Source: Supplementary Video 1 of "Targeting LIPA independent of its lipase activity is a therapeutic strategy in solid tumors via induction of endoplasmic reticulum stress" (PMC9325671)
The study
The authors made a series of related small molecules, picked out ERX-41, and test what it does to triple-negative breast cancer cells and to normal mammary cells, and what it binds to in the cell.

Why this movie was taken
It is part of the first description of ERX-41 in culture. The cells are MDA-MB-231, a human triple-negative breast cancer line, given either vehicle (control) or 1 µM ERX-41. Grey is the transmitted-light view of the cells. Green is SYTOX Green (0.2 µM, added about 15 min before imaging), which the authors use to mark dead cells. The images come from an automated live-cell microscope. The printed clock (h:min:s) reads 0:00:00 in the first frame and 29:54:59 in the last. Scale bar 1000 µm. The caption names both conditions, but the two frames seen show one unlabelled field each; vehicle and ERX-41 may be shown one after the other, with the clock restarting, but this is not confirmed.

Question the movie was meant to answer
Does the number of SYTOX Green-positive cells change over about 30 h, and does it differ between vehicle and ERX-41?

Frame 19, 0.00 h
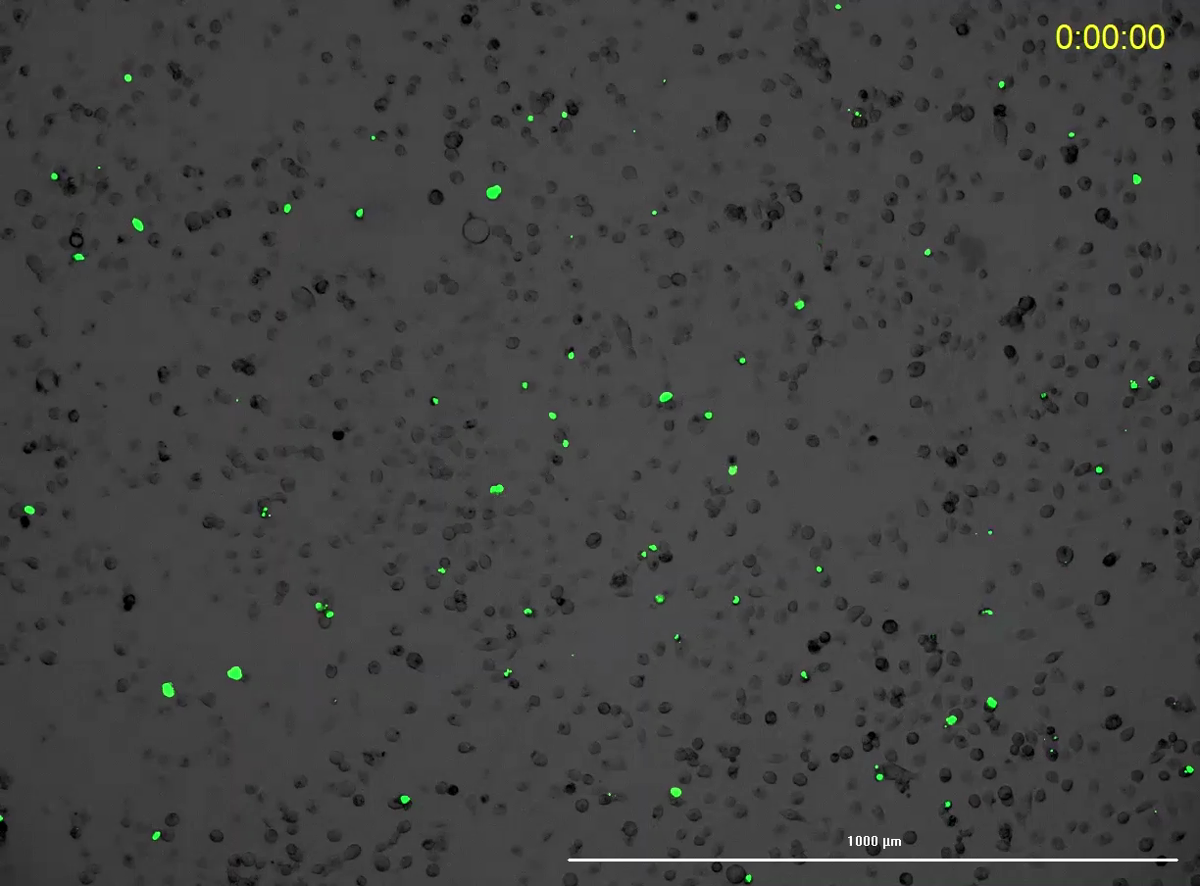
MDA-MB-231 cells are triple-negative: they lack oestrogen and progesterone receptors and HER2 amplification, so the usual receptor-directed drugs have little to act on. In culture they normally attach, spread into spindle shapes, crawl and divide as individuals rather than forming a tight epithelial sheet. A living cell keeps its plasma membrane sealed, which excludes SYTOX Green. Once the membrane fails, the dye enters, binds nucleic acid and becomes strongly fluorescent. The signal therefore reports loss of membrane integrity, whatever the route to death, and may come well after the cell is committed to dying. The experiment asks whether ERX-41 pushes more cells past that point than vehicle does. The title card before this field names vehicle, so this is the control.

At the start, nearly all of roughly 900 cells exclude the dye. About 70 SYTOX-positive bodies are scattered singly among them, with no focus of death. The larger ones are probably whole nuclei of dead cells, the specks nuclear fragments or debris. This looks like a baseline, probably left by cell handling and ordinary turnover. Most cells are still rounded or only slightly elongated, with open substrate between them, perhaps because they were plated recently and have not fully spread.

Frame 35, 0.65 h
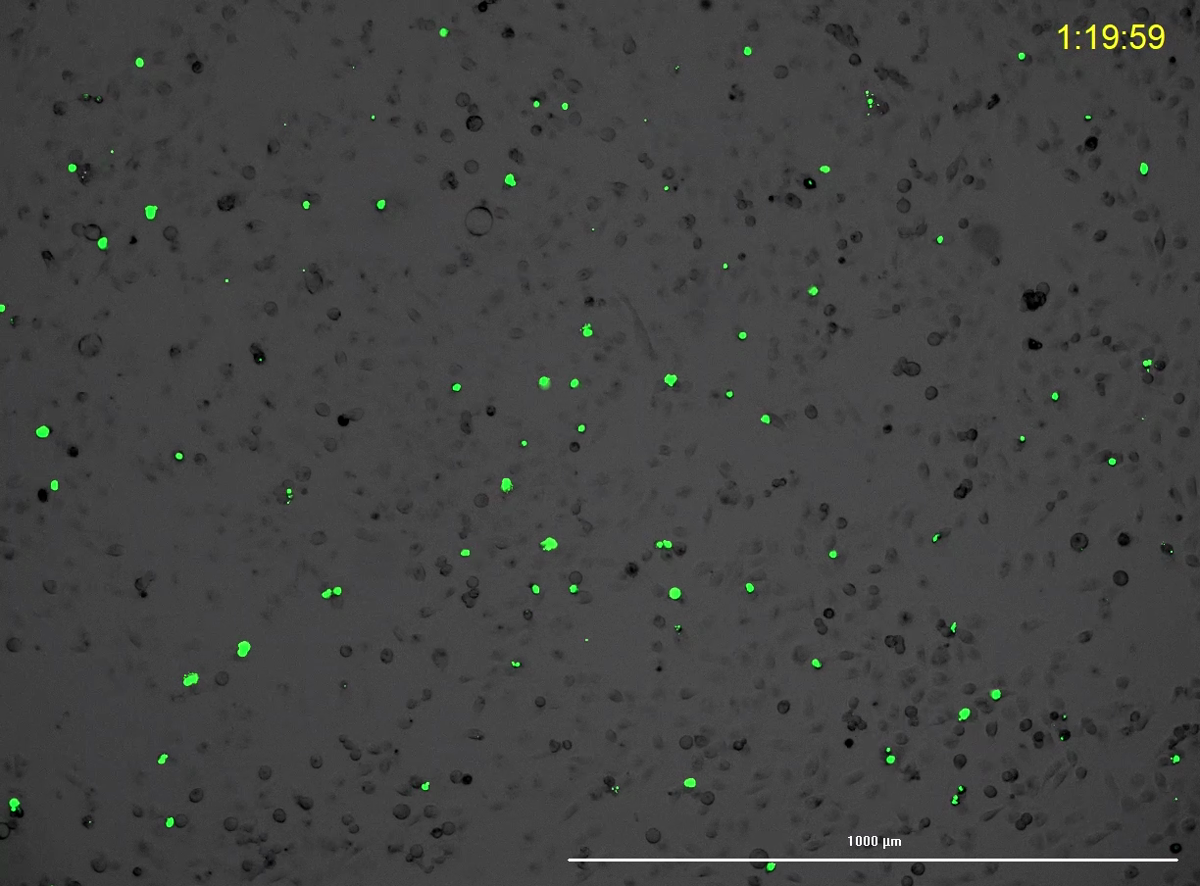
Over these 80 minutes by the printed clock, the vehicle-treated cells attach and spread. Many that began as dark, rounded bodies have thinned into faint, flat outlines, some now spindle-shaped, which supports the earlier guess of recent plating. A focus change may add to the fading, but cells still rounded keep strong contrast beside the flat ones. Underneath, integrins are probably gripping the substrate while actin-driven protrusions extend the cell edge. This takes energy and working adhesions, so most cells appear healthy.

Membrane failure remains rare. Most of the original SYTOX-positive bodies persist, and positive bodies rise only from about 70 to about 85, scattered singly. Some of the rise is local death: at least four newcomers start as faint specks and grow several-fold close to where they appeared within an hour, as expected when a leaking cell fills with dye. Others may be dead cells settling from the medium: one large, blurred positive body appeared briefly around 40 minutes and was gone ten minutes later, as a drifting one would. There is no early wave of killing.

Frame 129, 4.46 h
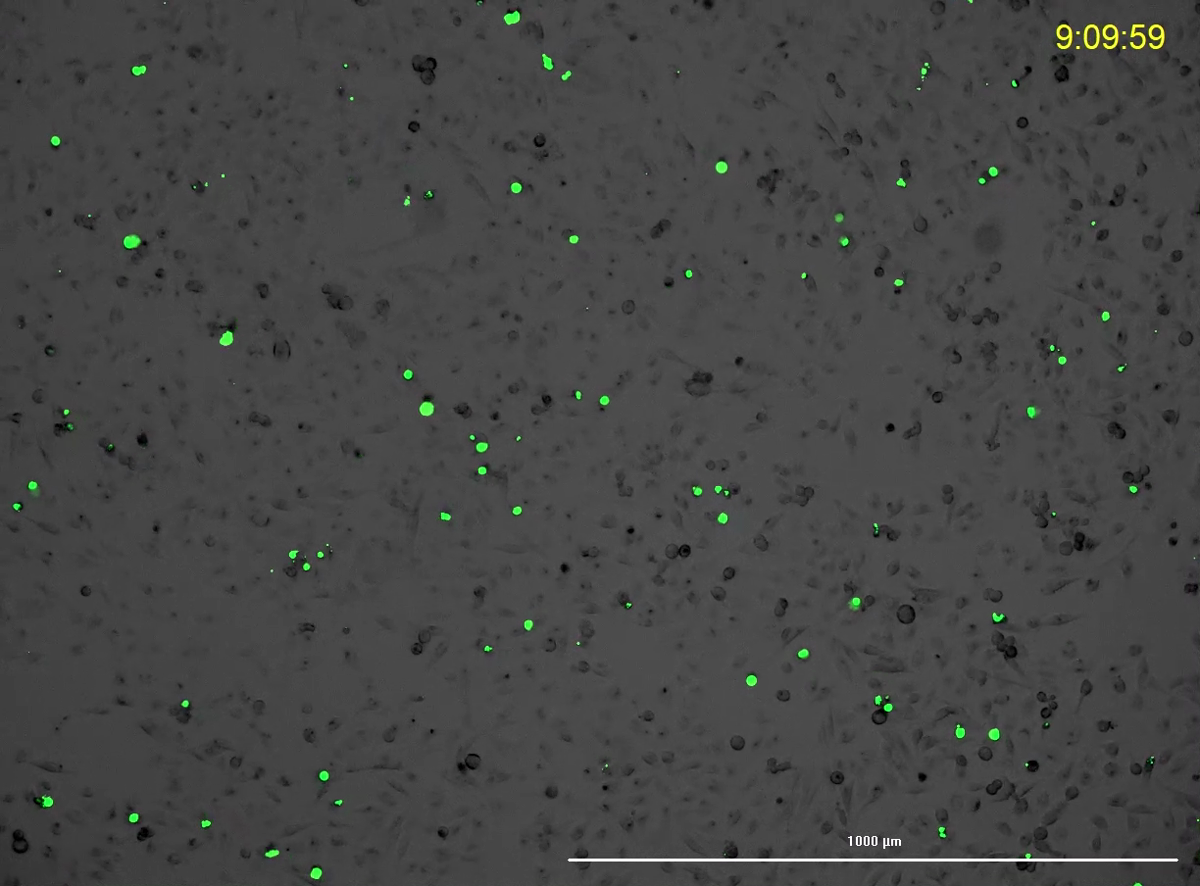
The vehicle culture gets through nearly eight more hours by the printed clock without a wave of membrane failure. The number of SYTOX-positive bodies stays roughly level, still scattered among a large majority of dye-excluding cells. Some bodies appear or vanish, so a small turnover of dying, drifting and fragmenting cells could hide in that steady count. Without drug, then, membrane failure stays at a low background rate.

Many living cells remain flat, and more are now clearly elongated, so adhesion and cytoskeletal polarity appear intact. Some are still rounded, singly or in clumps; these may be poorly attached, stressed or dividing, which this magnification cannot separate.

The dead bodies shift by up to a couple of hundred micrometres in different directions, which stage drift alone would not produce. Having lost their grip, they are probably nudged by crawling neighbours or carried by slow currents in the medium.

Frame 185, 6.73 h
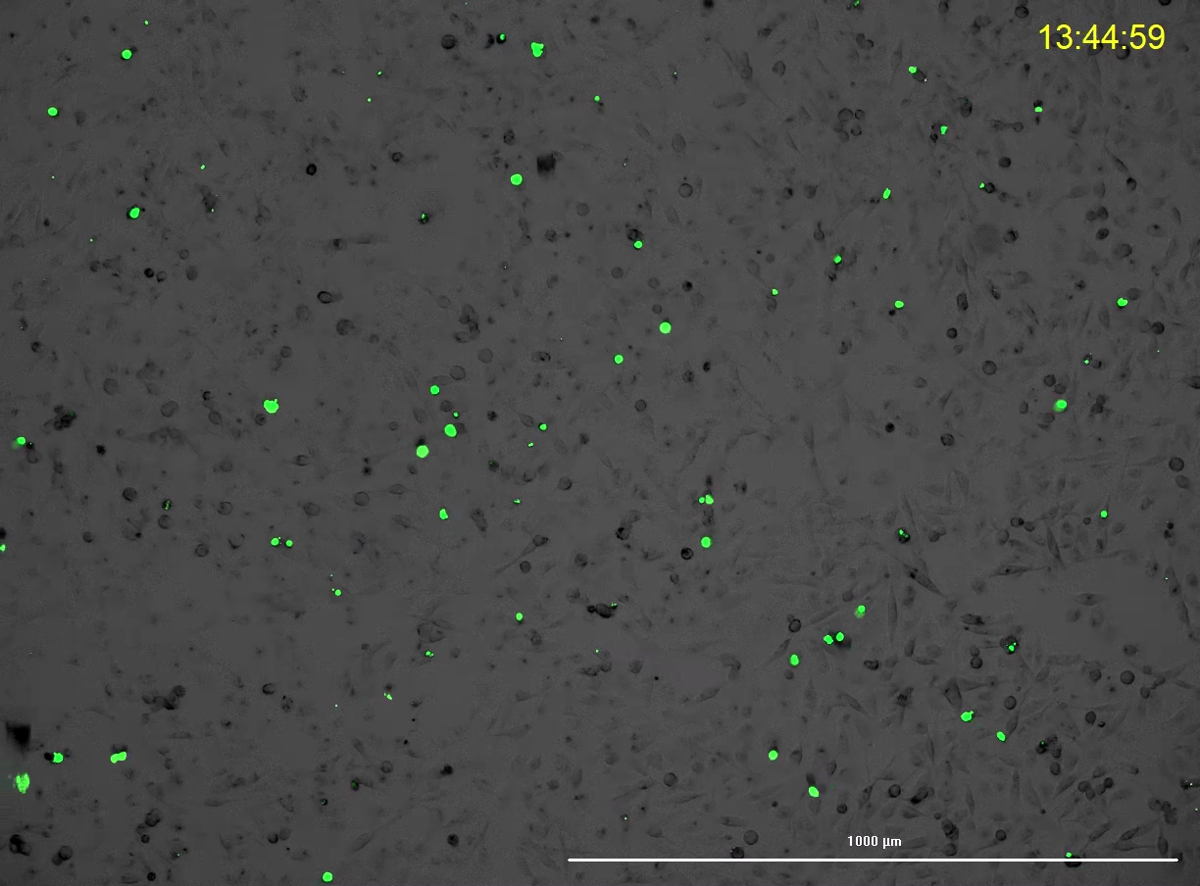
By 13:45 on the printed clock, the vehicle culture still shows no wave of membrane failure. Most cells exclude SYTOX, and positive bodies have become fewer, by about a quarter. That fall does not mean dead cells recover. At least six bodies dimmed and shrank gradually, with little net movement, over one to four hours, most of them while touching or lying beside dye-negative cells; one was incorporated into a clump of rounded cells and lost its signal over about 100 minutes. Its DNA was probably degraded or the body engulfed by neighbours, although dye bleaching cannot be excluded. Conversely, a bright doublet that appeared in open space moved about 200 µm within 40 minutes, much faster than these cells normally crawl, so it probably drifted in already dead. The count therefore reflects death, loss and transport together.

Living cells are more distinctly spindle-shaped, especially in the denser region near the scale bar, where long tapering bodies lie beside one another. Continued polarisation suggests working adhesions and cytoskeleton in much of the population. Many rounded cells remain dye-negative.

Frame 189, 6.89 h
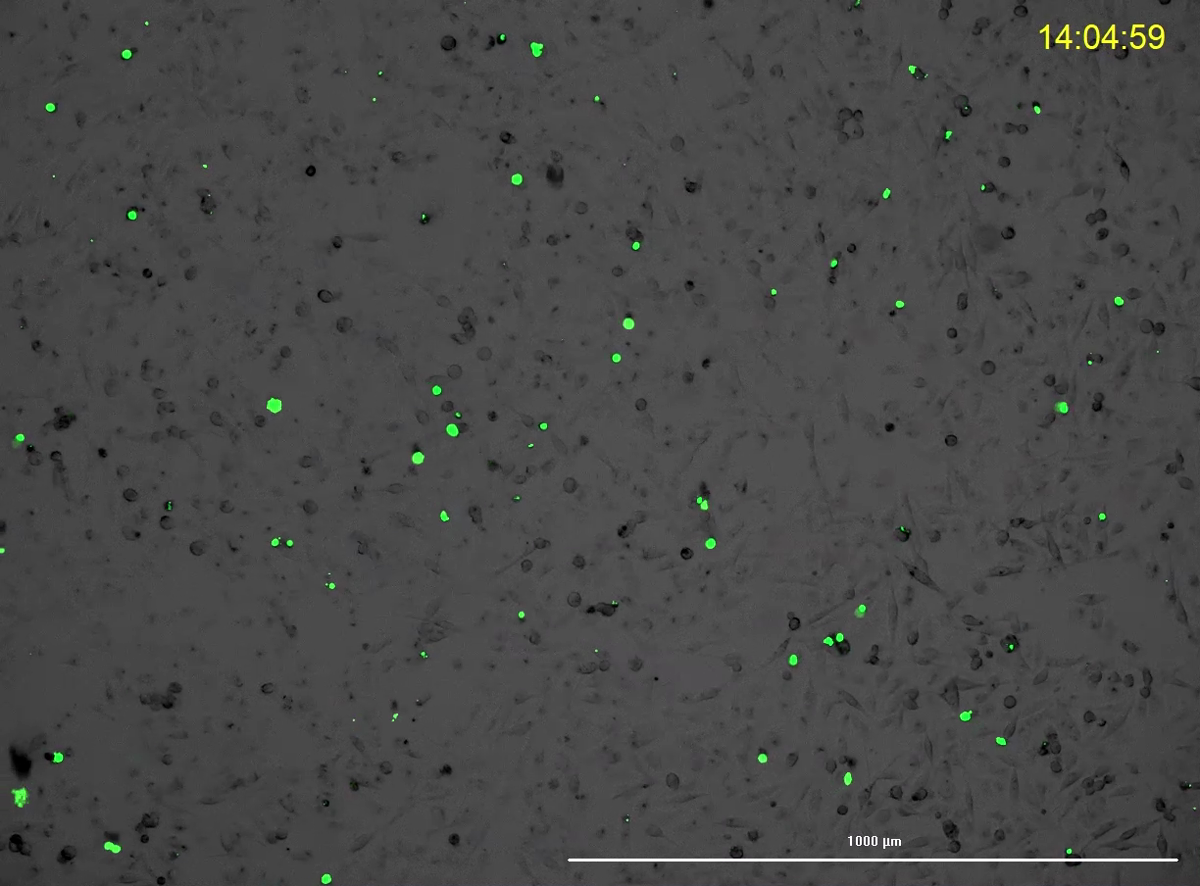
Membrane failure does not visibly advance over these 20 minutes. The SYTOX-positive count stays about level, almost every body can be matched to an earlier one, and the spindle-shaped cells keep their shapes. The only possible newcomer is a faint speck in a dark, rounded cell, too little to count confidently as a death.

What changes is the position of dead cells that have lost their hold. A bright doublet, probably the one described earlier, travels about 150 µm at a steady pace, while a positive body close by hardly moves. Two other positive bodies each shift about 60 µm, in roughly opposite directions. Even the slower pair move at about 3 µm per minute, some five times the median crawling speed measured elsewhere for MDA-MB-231 cells, 0.57 µm per minute (PMC4049640), so neighbours nudging them is a weaker explanation here than local currents in the medium. The dead bodies that stay put, most shifting only a few micrometres, are probably still stuck to the substrate or to other cells.

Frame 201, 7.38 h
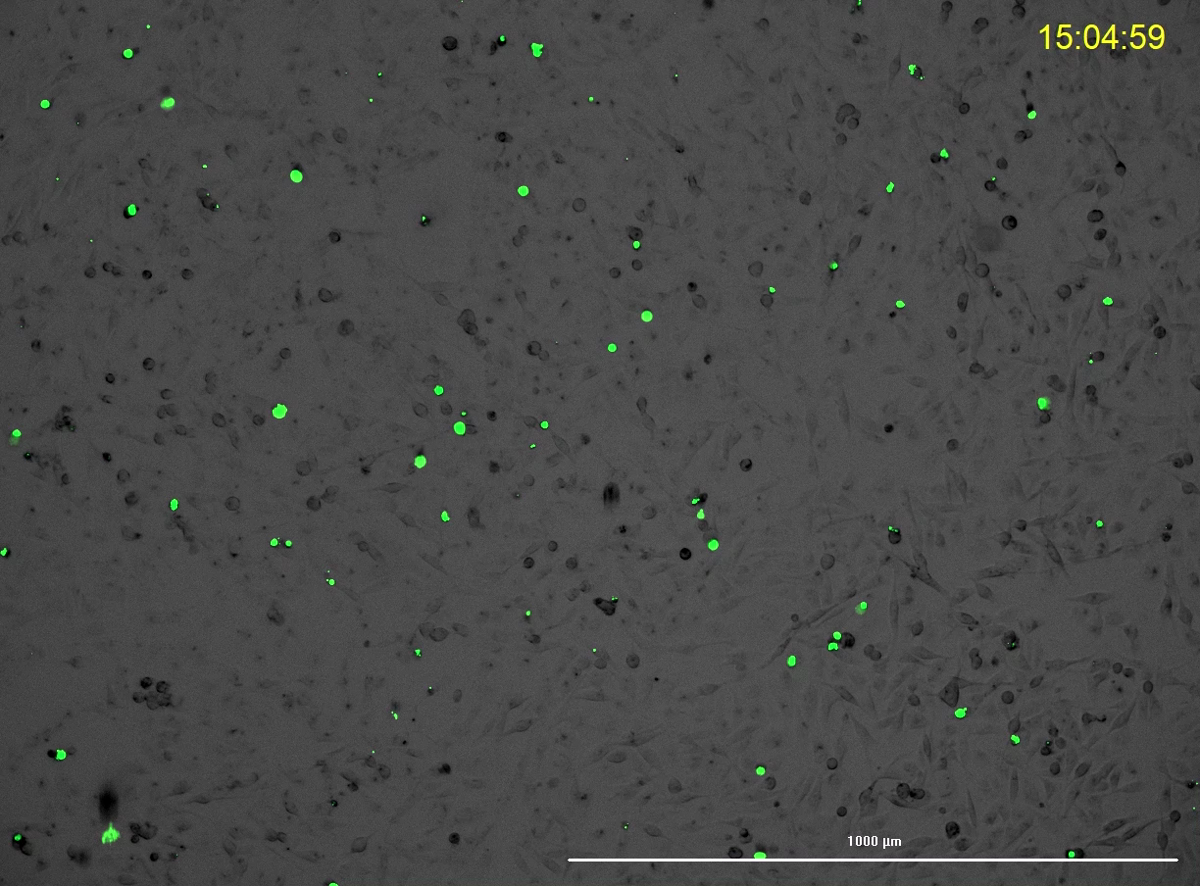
Individual cells are losing membrane integrity, and two can now be followed as they do so, rather than drifting in already dead. In open substrate, a compact, dark cell that excluded SYTOX became brightly positive in place within ten minutes, by 14:25, as expected when the membrane gives way abruptly and dye reaches the DNA. A second rounded cell held only a faint bar of signal for about 50 minutes, then brightened strongly by 15:05. Its membrane probably leaked slowly before failing. The bar could be condensed chromosomes in a cell that died in mitosis, but a shrunken or fragmented nucleus is as plausible at this magnification.

These deaths barely move the total, because transport continues: one positive body drifted in from outside the field while the doublet drifted out. Most cells still exclude dye and the spindle-shaped ones persist, so this is the sporadic death of a vehicle-treated culture, not a wave.

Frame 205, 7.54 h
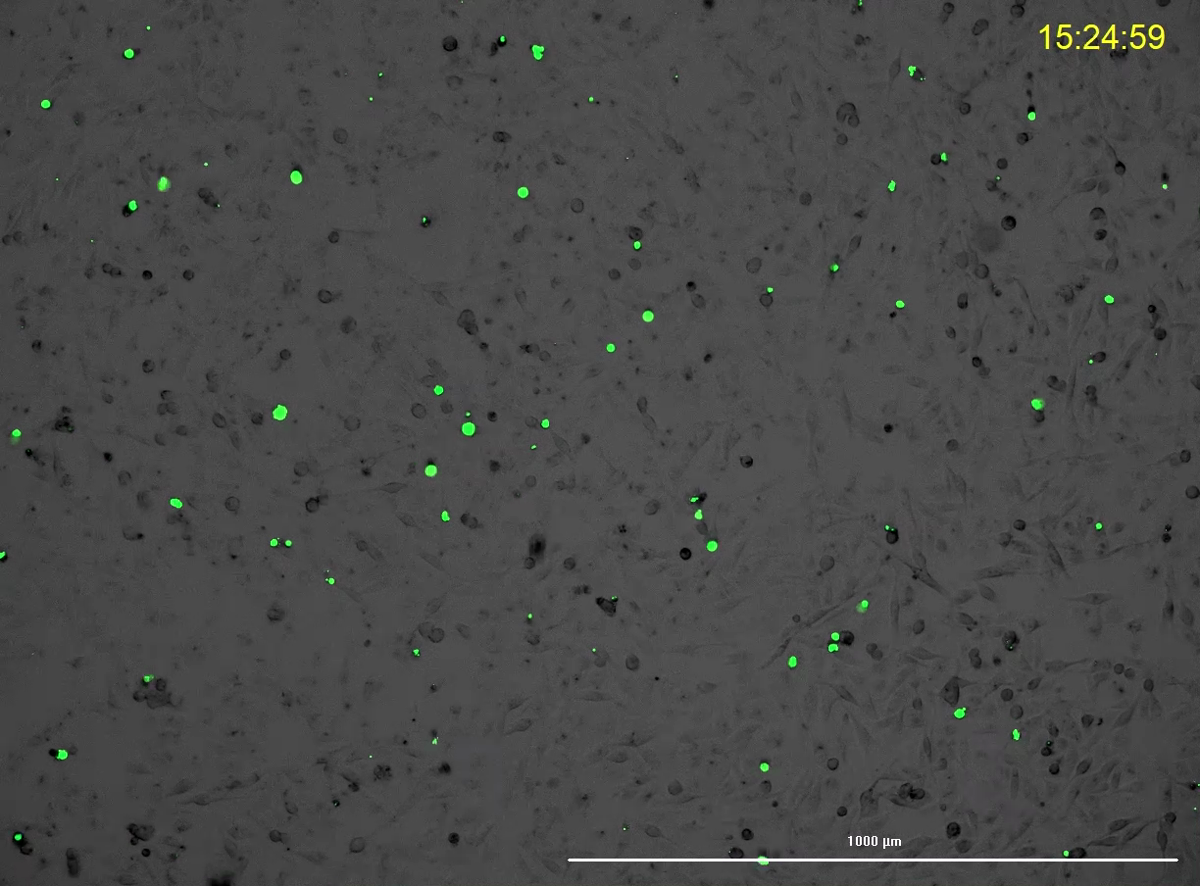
Detached material keeps redistributing, and the culture still shows no wave of membrane failure. A ragged SYTOX-positive aggregate travels about 170 µm in ten minutes and then leaves the field, far too fast for crawling. The dark, blurred shape beside it is probably the aggregate's own displaced transmitted-light image, since drifting bodies here carry one on the same side and settled bodies do not; this marks it as floating above the attached layer. A blurred positive body drifts about 160 µm, turning partway, while a dark, dye-negative body travels a similar distance on another course. The dye-negative floater may be a detached cell with a sealed membrane, or debris with little accessible DNA, so losing attachment need not coincide with taking up dye.

Four or so rounded cells that lay side by side pack into a tighter clump by 15:14, and a small positive doublet appears at its edge by 15:24. One of them may have just lost membrane integrity, but a fragment drifting in would look the same. Another positive speck appears elsewhere, so gains and losses leave the total roughly level. Spindle-shaped cells persist, dye-free.

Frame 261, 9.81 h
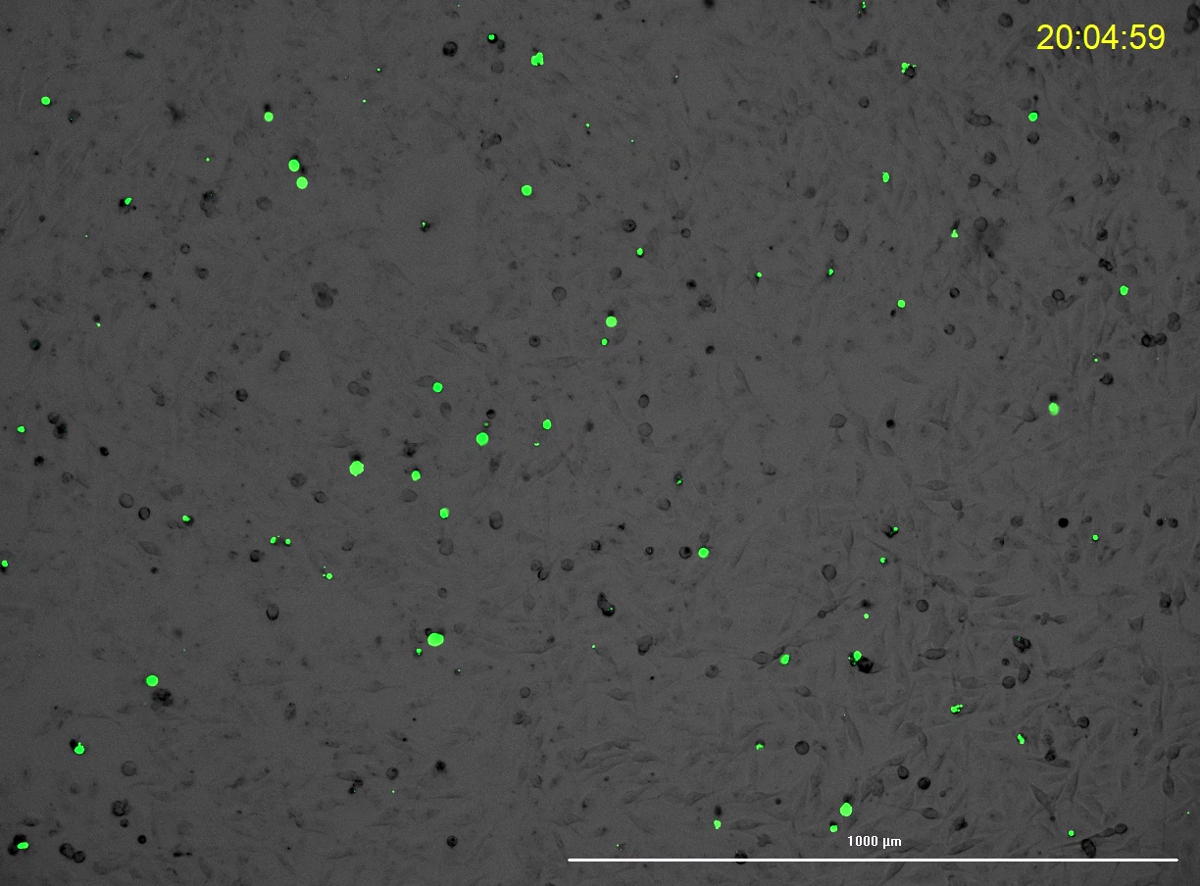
The vehicle culture keeps losing cells one at a time, still without a wave: over nearly five hours most cells go on excluding SYTOX, and positive bodies stay level. Several cells can be placed as dying where they sat, and each first contracts into a dark, dye-negative body. A rounded cell in the denser region turns positive by 17:04 and is larger and brighter by 17:44. An elongated cell beside an already dead body shrinks and darkens, then fills with dye from about 18:10. In open substrate, a ragged, dark cell becomes a bright doublet by 18:40 and swells into a single large body by 19:10. Contraction, rupture and then swelling are the order expected when a cell fails first in adhesion and then in membrane integrity.

At the clump described earlier, the small positive doublet gives way to a full round body by 15:35, which remains attached for hours. That favours membrane failure in a clump member over a passing fragment.

Other positive bodies drift in, drift out or fade, which keeps the total level. Extended spindle cells persist, especially in the denser region, so much of the population still adheres.

